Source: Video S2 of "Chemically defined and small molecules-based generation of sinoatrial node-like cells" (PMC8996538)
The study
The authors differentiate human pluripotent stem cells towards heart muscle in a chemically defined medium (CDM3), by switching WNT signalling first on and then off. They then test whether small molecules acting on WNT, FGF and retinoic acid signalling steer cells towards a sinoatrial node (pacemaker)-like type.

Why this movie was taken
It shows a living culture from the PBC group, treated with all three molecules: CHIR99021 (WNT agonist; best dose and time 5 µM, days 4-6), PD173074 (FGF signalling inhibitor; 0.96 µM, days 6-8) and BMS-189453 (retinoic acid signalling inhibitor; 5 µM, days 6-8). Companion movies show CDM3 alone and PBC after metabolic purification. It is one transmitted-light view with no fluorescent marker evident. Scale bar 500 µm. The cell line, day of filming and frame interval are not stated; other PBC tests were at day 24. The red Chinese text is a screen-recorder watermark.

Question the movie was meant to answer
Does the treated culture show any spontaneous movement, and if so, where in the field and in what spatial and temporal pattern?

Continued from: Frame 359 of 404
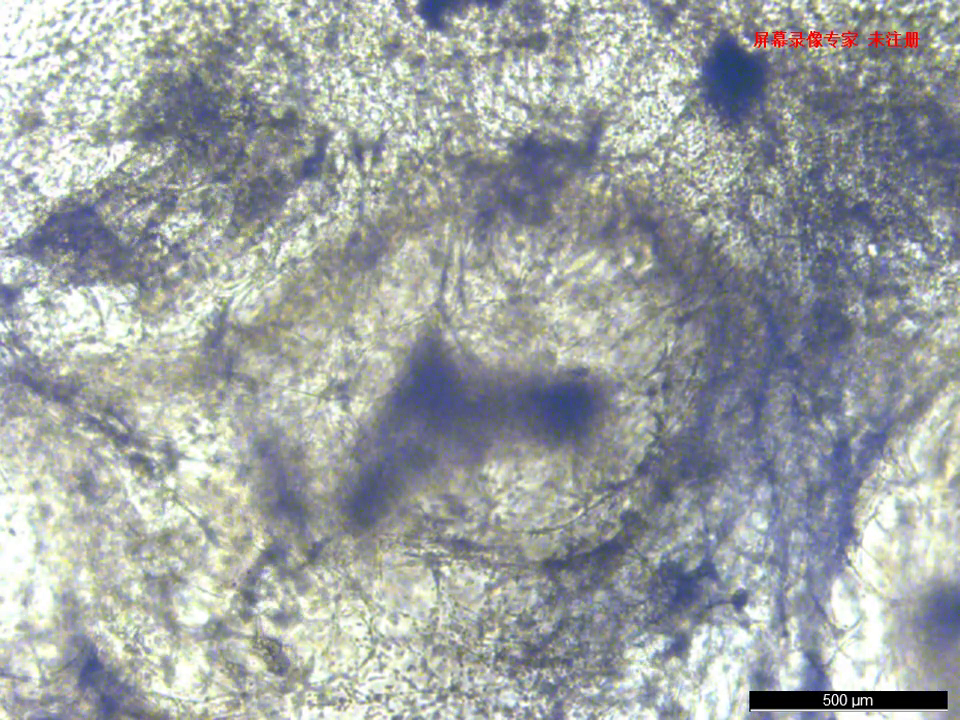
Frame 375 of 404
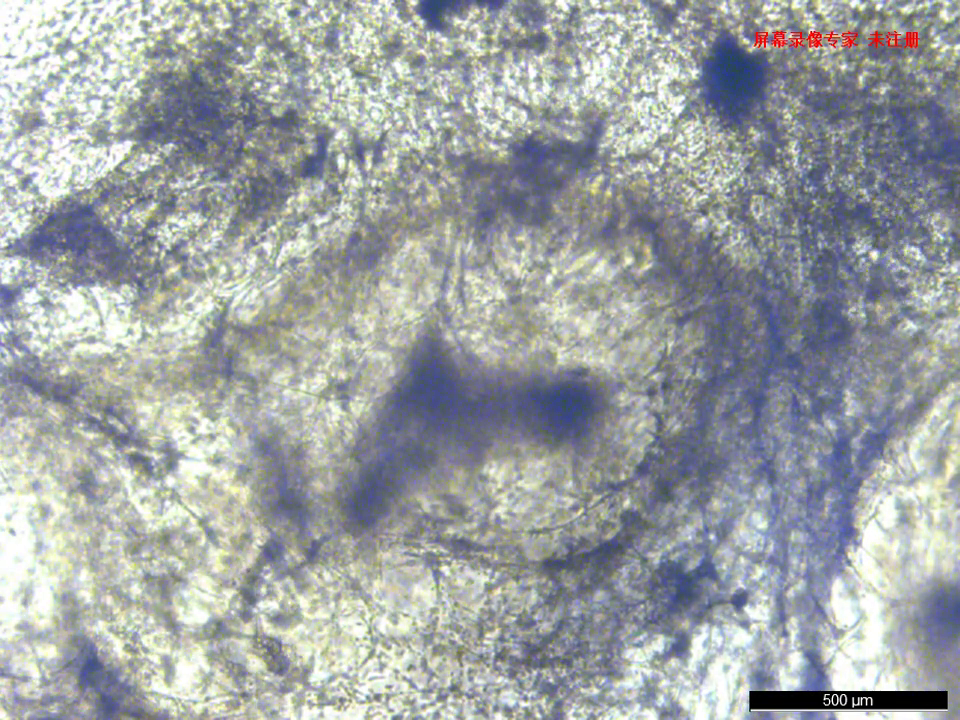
The strand field completes a pair near 360, then rests until the current frame, when it begins to contract again. During that rest the outer upper part of the dense band twitches near 365 and again now. Its fine texture shifts by about 4 µm, up to 10 µm, away from the round clump and recovers within about three frames. This is its established ten-frame beat. The strands are still during the beat at 365, so the band's own cardiomyocytes are probably shortening and are not being tugged.

The band's beat is the steadiest in the culture, and the strand field's pauses do not disturb it. That points to little or no electrical coupling between them, perhaps because stroma separates them. At the foot of the same band the fast site twitches near 365 and the larger area follows about three frames later, near 368, a delay that fits slow, marginal conduction. Steadiness alone does not make the band nodal, since other immature cardiomyocytes can also fire spontaneously.

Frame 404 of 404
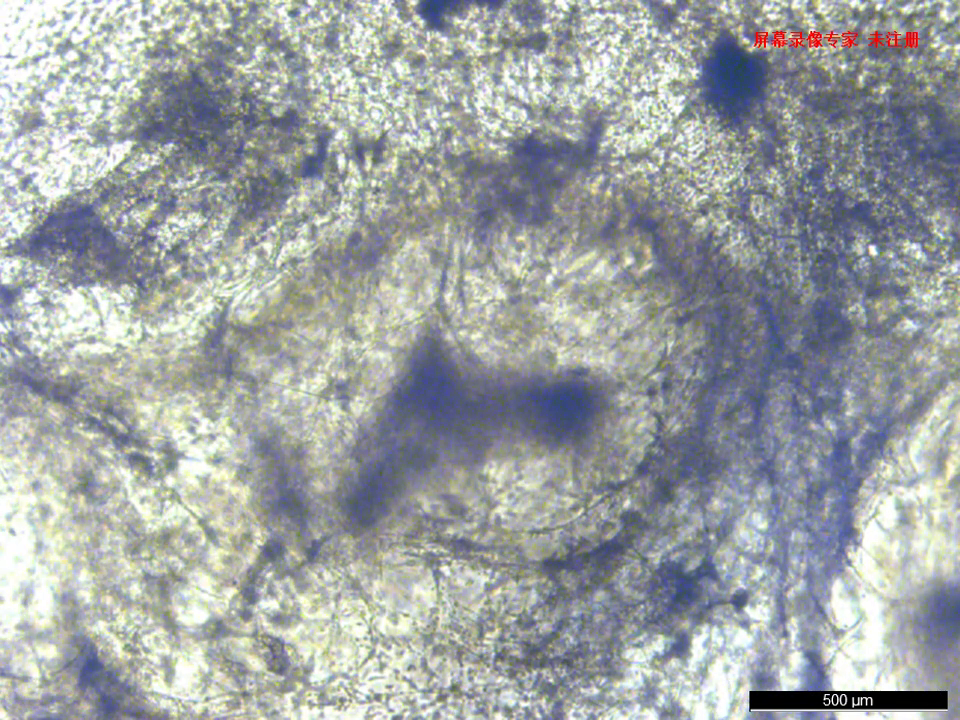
The culture beats almost to the end: the strand field near 376, 381, 387 and 392, the flank patches near 379 and 390 inside the two pairs, and the outer band near 385 and 395. The band's foot beats near 384, and tissue beyond the aggregate's slanting arm near 382, 390 and 399. The final frame catches them between contractions, and the strands converge as sharply as at the start, so the movement is elastic and leaves no visible remodelling.

Overall, several contractile groups beat without visible stimulation at their own pace: about 50 beats in the strand field, 24 in the flank, 39 in the outer band, 22 at its foot, and 49 and 38 in the two groups by the aggregate's slanting arm. Field and flank appear coupled with delay, and the foot appears to follow a faster site with block; the band runs free. Multiple, partly insulated pacemaker sites explain this best. Beats per minute, impulse origin and nodal identity would need timing, calcium or voltage recordings, and markers.

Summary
The culture is a thick, mixed sheet holding several groups of cells, probably cardiomyocytes, that beat throughout the movie at different rates. In such cells, membrane firing admits calcium, actin-myosin shortens, and calcium removal lets the tissue recoil. Only the movement is visible here; the calcium and voltage steps are inferred.

The field at and beyond the oval's upper edge twitches about 50 times, moving about 6 µm toward the oval and dragging the strands roughly 8 µm (up to 14 µm). Its beats come often in pairs four to six frames apart, separated by pauses of up to 16 frames. Dark patches on the flank away from the dense band beat about 24 times, nearly always between the two beats of a pair. The outer upper part of the band beats 39 times, every 10.2 frames with little variation. Its foot beats 22 times, 15-18 or 21-22 frames apart. Two groups by the aggregate's slanting arm beat about every eight and nine frames, one of them skipping beats. Each twitch lasts about two to three frames at half height. The thick aggregate moves about 1 µm, and the resting shape is the same at frames 1 and 404.

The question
Yes. The treated culture moves spontaneously, as far as can be seen, in at least five areas, from first frames to last. The pattern is multifocal: steady in the outer band, grouped in the strand field, slower in the flank and the band's foot. Frame 333 shows the outer band contracted with the strands at rest, and frame 335 shows the strands pulled. No single wave drives the whole sheet. By contrast, the companion CDM3 culture shows one shared rhythm across its view, but one view of each cannot establish a treatment effect. The frame interval is unknown, so no beats per minute can be given, and pacemaker identity remains untested.

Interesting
The flank contracts inside 23 of 24 cases between two strand-field beats no more than six frames apart; shifting its beat train in time gives about 9 on average and never more than 14. The flank usually follows the first beat by about three frames, and the second comes about two frames later. Lone beats without a flank response, near 34, 90 and 245, have no early partner. An impulse crossing slowly and returning as an echo could cause this, as could paired firing with block into the flank. Confidence is high in the order, moderate in the coupling and low in the echo. Voltage mapping, or cutting the bridge between the regions, would test it.

The band's foot contracts with about every second or third twitch of a small, faster site beside it, as if a focus were driving tissue that cannot always follow. Confidence is moderate, because the site is small and partly moves with the foot. Pacing the site at different rates, with calcium imaging, would help.

The outer band's even beat ignores the strand field's pauses. This suggests separate pacemaker sites insulated by stroma or sparse gap junctions. I am fairly sure of the independence, but not of its cause. Connexin and vimentin staining with HCN4 and SHOX2, and HCN or ryanodine-receptor block, would test coupling and nodal identity.

